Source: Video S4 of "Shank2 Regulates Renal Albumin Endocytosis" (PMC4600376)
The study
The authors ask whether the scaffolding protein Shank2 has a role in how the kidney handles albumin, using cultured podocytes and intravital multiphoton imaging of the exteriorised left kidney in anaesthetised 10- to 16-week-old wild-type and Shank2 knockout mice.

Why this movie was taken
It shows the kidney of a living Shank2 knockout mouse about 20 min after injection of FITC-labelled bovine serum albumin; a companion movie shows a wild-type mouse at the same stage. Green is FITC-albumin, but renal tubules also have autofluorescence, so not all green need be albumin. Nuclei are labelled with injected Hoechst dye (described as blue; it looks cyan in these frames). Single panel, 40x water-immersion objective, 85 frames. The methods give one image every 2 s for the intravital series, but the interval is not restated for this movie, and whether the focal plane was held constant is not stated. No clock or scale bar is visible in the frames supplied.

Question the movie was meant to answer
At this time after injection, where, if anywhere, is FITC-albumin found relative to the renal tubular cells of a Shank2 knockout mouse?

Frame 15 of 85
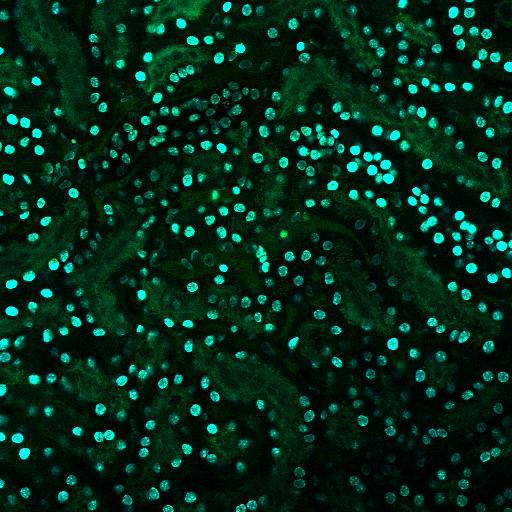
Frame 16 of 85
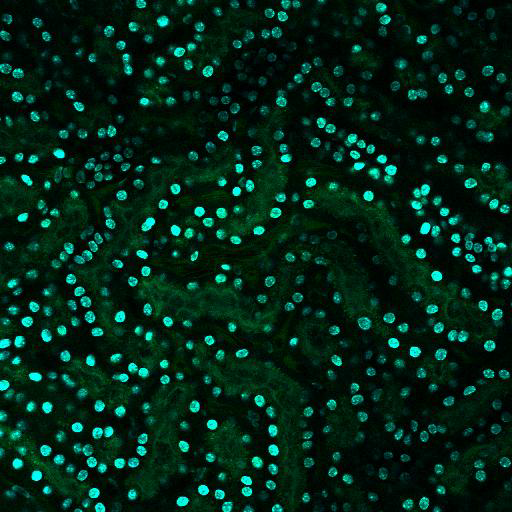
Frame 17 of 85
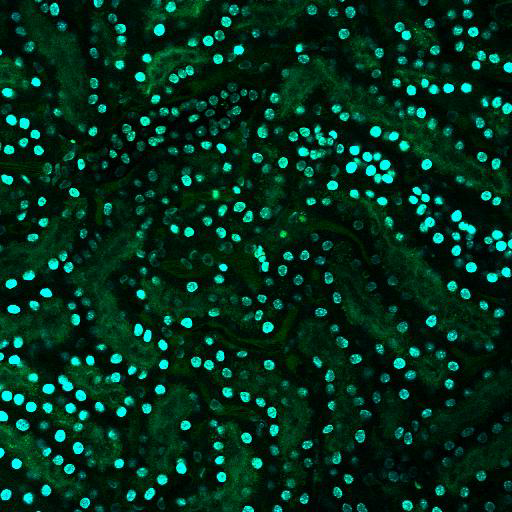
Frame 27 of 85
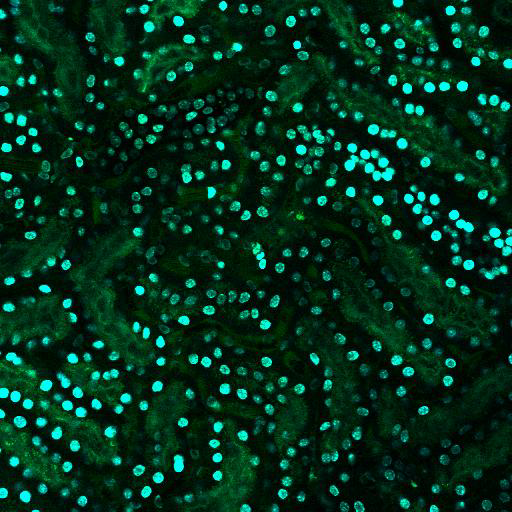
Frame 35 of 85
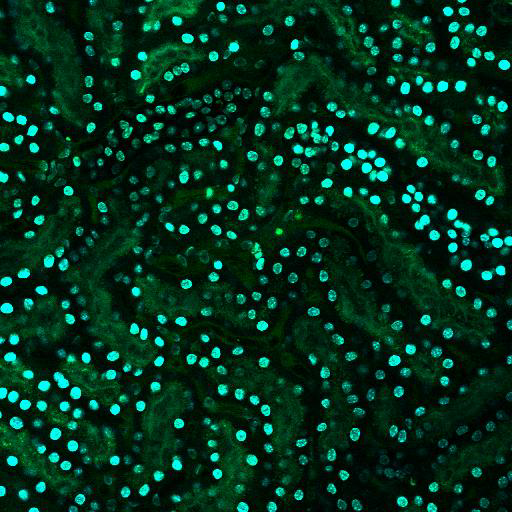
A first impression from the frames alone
Fine FITC-channel specks multiply at matched depth while the diffuse haze hardly changes. Seen: when the section returns to earlier nuclear landmarks, specks are more numerous (the notes count two to three times as many for frames 12-14 against 70-72 and 83-85). Nuclei are not sharper and the haze rises only slightly. Inference: material is becoming concentrated in small compartments within minutes. This could be slow residual albumin endocytosis without Shank2, or laser-induced autofluorescence in lysosomes. The first would mean uptake is slowed and not absent; the second would mean that imaging itself produces a false uptake signal.

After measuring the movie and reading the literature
Green specks brighten in knockout kidney tubule cells
In one live kidney lacking Shank2, tiny green dots bright enough to count in tubule cells became about two to three times as common from the start to the end of one movie, mostly because faint dots brightened, but the movie cannot show whether they are albumin, the tissue's own glow or trapped nuclear dye.

The paper asks whether kidney tubules lacking Shank2 still take up albumin, and says mostly they do not. The first reader saw fine green specks multiplying when the section returned to a familiar plane.

What they are cannot be decided from these files: there is no uninjected time course, spectral separation, lysosome marker or z-stack. The change itself is measurable. Tiles were matched on nuclei alone, and specks counted against a threshold scaled to the local haze. From frames 8-14 to 62-85, 16 of 22 tiles gained specks, 2 lost and 4 were level, and the count rose from 111 to 295, while nuclear texture and edges stayed the same. From 44-50 to 67-85, with equal haze, 20 of 30 tiles gained and 5 lost. Dark areas show no rise.

The claim must be narrowed. Most late specks (78%, chance 24%) already had a fainter counterpart in the early frames, so specks mainly brighten; few need be new. Haze at matched depth rises 10-17% rather than staying fixed. Frames 17-19 against 36-38 show nothing (6 of 27 tiles up, 7 down), while 20-23 against 28-31 changes 41% within eight frames. The rise is therefore not steady, and some plane or tilt mismatch may remain.

Nor is it shown to be specific to the knockout. The wild-type movie is flat from frames 1-10 to 30-40 but rises 24% by frames 76-85, with 34 of 55 tiles up and 16 down. I had first read wild type as flat; that no longer holds. The knockout rise is larger, but one animal per genotype cannot establish a difference.

Tubules were granular before label was injected, and Hoechst loading raises green together with blue. I put FITC label brightening in endosomes or lysosomes, from new arrival or unquenching, at about 40%, autofluorescence at 30%, plane mismatch at 17% and trapped Hoechst at 13%.

The paper shows puncta in a few knockout tubules in one still, described as large and not internalised, without counts over time. Labelled albumin gathering in small vesicles and labelled protein brightening on degradation are known. What remains new is small: a within-movie rise in countable specks in one knockout field, cause untested. An uninjected knockout scanned identically, and an injected one imaged only at start and end, would settle it.

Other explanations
(1) Pre-existing or laser-induced lysosomal autofluorescence, about 30%. For: tubules are granular before injection in knockout and wild type; most late specks sit at old sites; a smaller rise also occurs in scanned wild-type tissue. Against: wild type is flat over its first 40 frames; no uninjected time course exists. (2) Residual plane, tilt or strain mismatch, about 17%. For: focus jumps at 15-17; early-late whole-frame similarity is 0.81-0.89 against about 0.93-0.96 among late frames; 41% change in eight frames. Against: nuclei equally sharp; early depth range overlaps the late one by proxy; rise from 44-50 to 67-85 at equal haze. (3) Hoechst trapped in acidic vesicles, about 13%. For: blue and green rise together during dye loading in S2. Against: nuclear brightness stable; speck colour is uninformative because red and blue both rise at specks, probably coarse video colour. (4) Noise, gain or sharper focus alone: largely excluded by dark-area and nuclear controls, though troughs rose in one comparison.

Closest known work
PMC4600376 (opened): nearest; same knockout, puncta in a few tubules at one time; no change over time. PMC9522658 (opened, passages): intravital mouse tubules take up labelled proteins within 10 min and later brighten as degradation unquenches the dye; other proteins, dyes and genotype (Ocrl). PMC9255719 (opened, passages): albumin binds the brush border and appears in small subapical vesicles within 100 s; labelled rat albumin, not this knockout. PMC8988037 (opened, passages): lysosomal autofluorescence must be thresholded out. PMC5086391 (opened, passages): diabetic mouse sections, minutes to days. Searches for imaging-induced granules in kidney and for Shank2 tubules found no matching report. What is left as new: only the within-movie rise in countable specks in one Shank2 knockout field, cause unknown.

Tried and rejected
Duplicated frames and haze saturation; noise or gain, by dark areas; focus sharpness, by nuclear texture and edges; haze increase alone, by haze-scaled thresholds; chance coincidence of specks, 78% vs 24%. My first wild-type comparison (320 vs 339, loose match) suggested no rise; stricter intervals in a check show a modest late rise, so I withdraw wild type as evidence against an imaging effect. Adjacent-frame checks gave no bias on the large sample (756 vs 828; 275 vs 259); a single pair gave 16 vs 10. Speck colour is not informative.

